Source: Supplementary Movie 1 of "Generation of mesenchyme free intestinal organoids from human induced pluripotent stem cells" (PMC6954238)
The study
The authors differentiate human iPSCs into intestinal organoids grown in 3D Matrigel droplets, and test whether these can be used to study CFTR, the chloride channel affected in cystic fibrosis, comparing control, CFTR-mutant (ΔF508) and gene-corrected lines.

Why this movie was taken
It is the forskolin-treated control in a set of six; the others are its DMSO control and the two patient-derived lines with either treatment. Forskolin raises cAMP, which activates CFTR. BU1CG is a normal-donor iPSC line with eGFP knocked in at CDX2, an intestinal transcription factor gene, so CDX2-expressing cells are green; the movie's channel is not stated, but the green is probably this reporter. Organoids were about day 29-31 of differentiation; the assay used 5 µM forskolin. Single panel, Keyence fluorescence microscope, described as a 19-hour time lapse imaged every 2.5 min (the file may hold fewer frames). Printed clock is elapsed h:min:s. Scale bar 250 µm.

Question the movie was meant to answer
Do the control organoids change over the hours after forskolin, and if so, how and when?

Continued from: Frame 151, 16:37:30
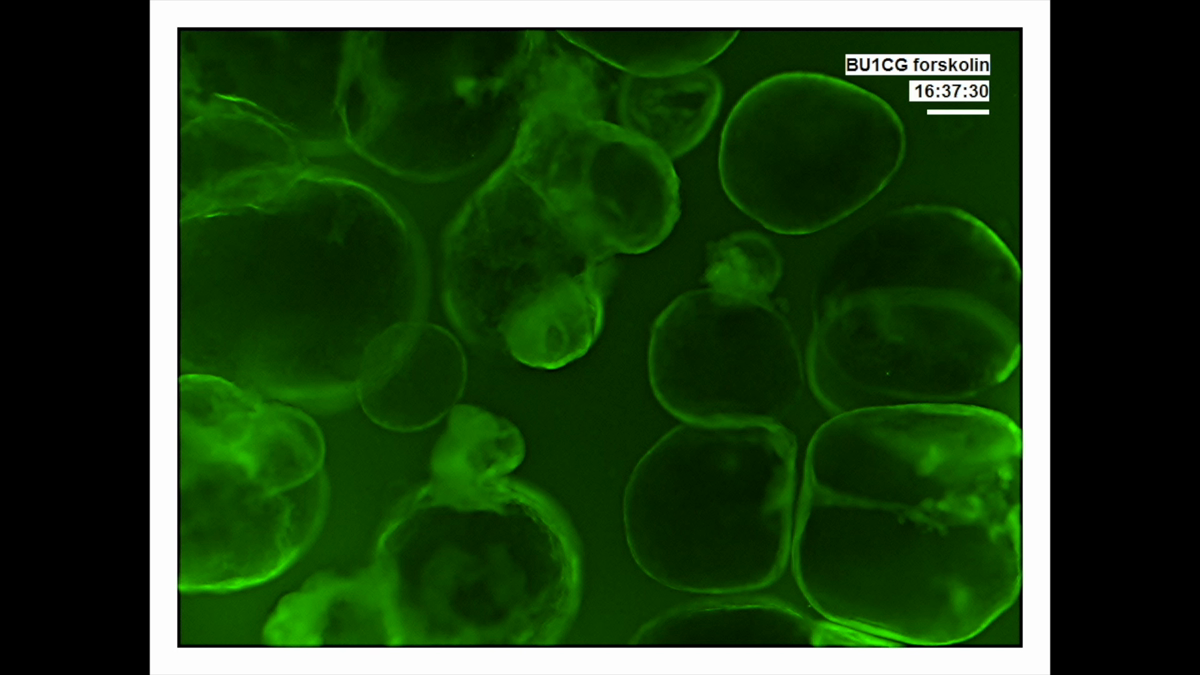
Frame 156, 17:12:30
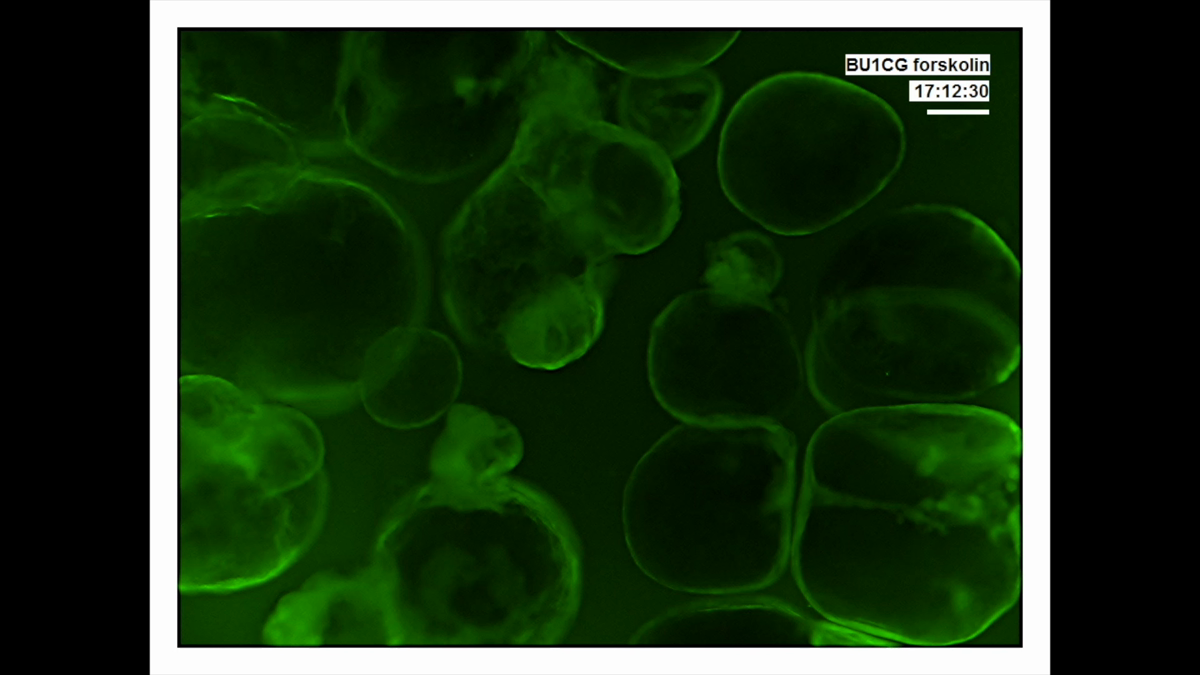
The small thin-walled cyst against the large left-hand organoid has begun losing fluid, the first clear deflation of a smooth cyst. From about 16:50 its rim draws in, most on its free side and top and least where it meets its neighbour, cutting its diameter by 5-6%, or about 15% in volume if its depth follows. The loss starts gradually and is fastest near the end. The cyst stays round while its neighbour's edge holds still, so squeezing is unlikely. A leak opening in the stretched epithelium, such as failing junctions or a small tear, probably now exceeds secretion, and the wall's elastic recoil keeps it smooth rather than crumpled. Active contraction could help, and no rupture is visible.

The failure is local: the isolated cyst widens by about 0.5%, its usual pace, and the oval cyst stays taut, so a general loss of secretory drive is unlikely. The compact organoid's flank pocket draws in very slightly, while the central and lower-left clusters essentially hold. Swelling thus reports retention as well as secretion.

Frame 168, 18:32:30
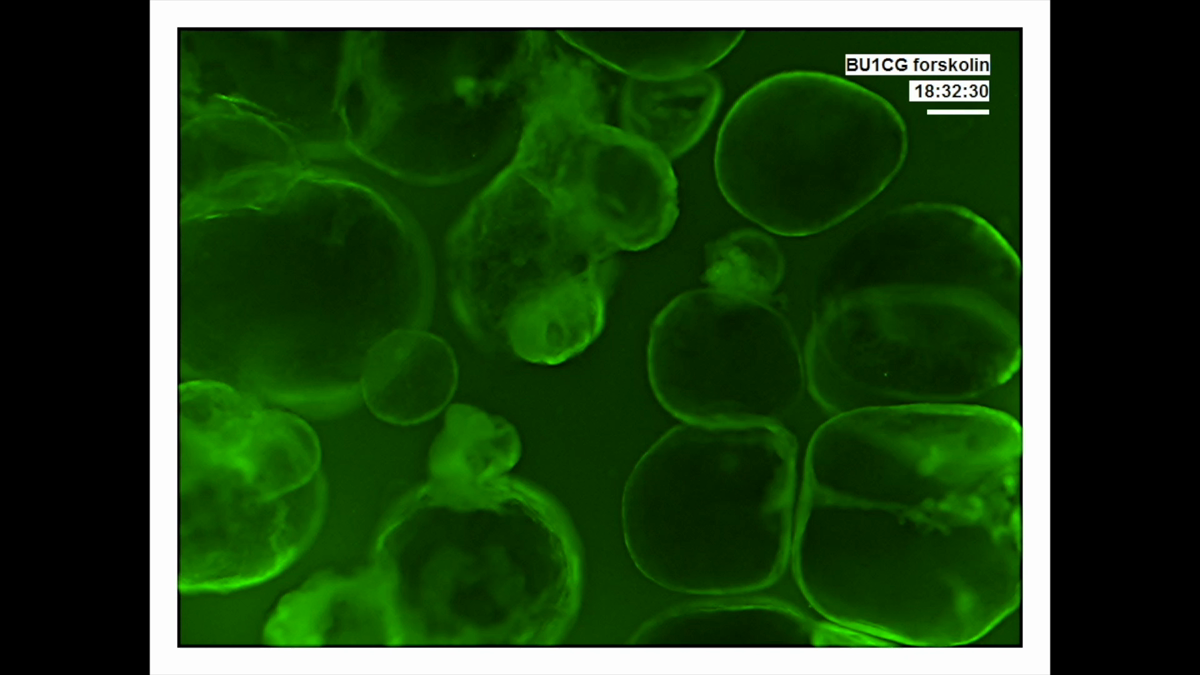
The small thin cyst stops deflating: it loses about another 9% in diameter, roughly 24% in volume if its depth follows, nearly all within the first half hour, then almost holds its size for the last 50 minutes. A persistent open tear should have kept draining it, so the leak has probably narrowed or resealed, or lower lumen pressure now lets secretion match the loss. It stays round and does not visibly refill.

The central cluster now gives back some regained volume. Its wall facing the large neighbouring organoid retreats by about 20 µm, its bright lobe by about as much, and its rounded chamber slightly. The neighbour's rim advances and may press on that wall, but retraction on several sides favours fluid loss or contraction. The lower-left cluster's top and free-side lobe retract by about 15-25 µm too. My suggestion that these compartments had resealed therefore holds only temporarily. Several organoids losing volume so close together may share a trigger, but nothing here reports one.

The isolated cyst meanwhile gains about 1.5% and the cyst above the oval one nearly 1%, so sealed epithelia still fill beyond eighteen hours.

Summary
Each organoid is a closed sac of CDX2-expressing epithelium. Forskolin should raise cAMP and open CFTR, so that chloride, then sodium and water, enter a sealed lumen and inflate it. Size reflects secretion minus leakage, limited by wall tension and neighbours.

Smooth cysts swelled from the first frames, fastest in the first 25 minutes. The isolated cyst widened about 12% by 3:05, then kept filling at a slowly declining pace, from about 2.5% in diameter per hour to about 1%, and never plateaued. By 18:32 it was about 45% wider and almost 40% taller, nearly 2-fold in outline area and perhaps 2.8-fold in volume if depth followed. The oval cyst widened by about 26%, and the cyst above it about doubled in outline area.

Folded organoids did the opposite at first. The compact organoid narrowed, buckled and sank from the start, and the lower-left and central clusters shrank, probably through leakage, contraction or both. From about seven to eleven hours, compartment by compartment, both clusters turned outward and partly refilled, then gave some back after about 17:00. A small thin cyst widened by 25% until 16:37, lost about 14% in an hour, and then stabilised.

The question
The control organoids do change, but not uniformly. Smooth, closed cysts begin enlarging at once and continue, ever more slowly, to the end (0:00, 0:45, 3:05, 11:45, 18:32). Several folded or compact organoids lose volume instead, mostly in the first six hours, and some later recover in part (9:25 to 15:25).

The movie answers whether, how and when clearly for isolated cysts, but only partly for crowded, overlapping or edge-cut ones. It does not show that forskolin causes the swelling, and its control argues against assuming so. In the DMSO movie of the same line, all three visible CDX2-positive organoids also enlarge: two neighbours together gain about 23% in outline area by 3:12, like the isolated cyst here, and one widens by over 80% by the end. In wild-type intestinal organoids, CFTR-dependent secretion occurs without forskolin (PMC10572896), so basal secretion or growth may explain much of this. By eye, ΔF508 organoids stay small and compact with either treatment and change little, while several corrected cysts swell under forskolin and corrected DMSO organoids do not clearly enlarge. That fits a need for working CFTR, but those lines differ in starting shape. A pre-treatment baseline, a CFTR inhibitor and more control organoids are needed.

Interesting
1. Genetically matched organoids swell or collapse side by side. Barrier quality, polarity or cell composition may set the outcome as much as CFTR; in pancreatic organoids, a leaky epithelium limits the pressure forskolin can build (PMC12807866). The split is certain, its cause here a guess. Lumen-injected dextran, with staining for ZO-1, CFTR and active myosin, would separate leak, missing secretion and contraction; blebbistatin would test contraction directly.

2. Some compartments lose fluid and then stabilise or refill. The small cyst shrank by about 14% between 16:45 and 17:45 but stayed round and about 8% wider than at the start, and the lower-left cluster's lower rim returned to its starting position by about 16 h. This suggests leaks that reseal or balance at lower pressure. I am confident of the shape changes, moderately so of the leak. Live junction imaging, lumenal dye and lumen-pressure measurement would test it.

3. Swelling cysts deform their surroundings and contents. The oval cyst and its strand-containing neighbour flatten against each other while expanding into open gel, and an internal strand snapped at about 10:20 and recoiled. Crowding may therefore hide secretion in outline-area assays. The flattening and the tear are clear; the size of the bias is unknown. Plating at several densities and gel stiffnesses, with 3D volume imaging, would measure it.

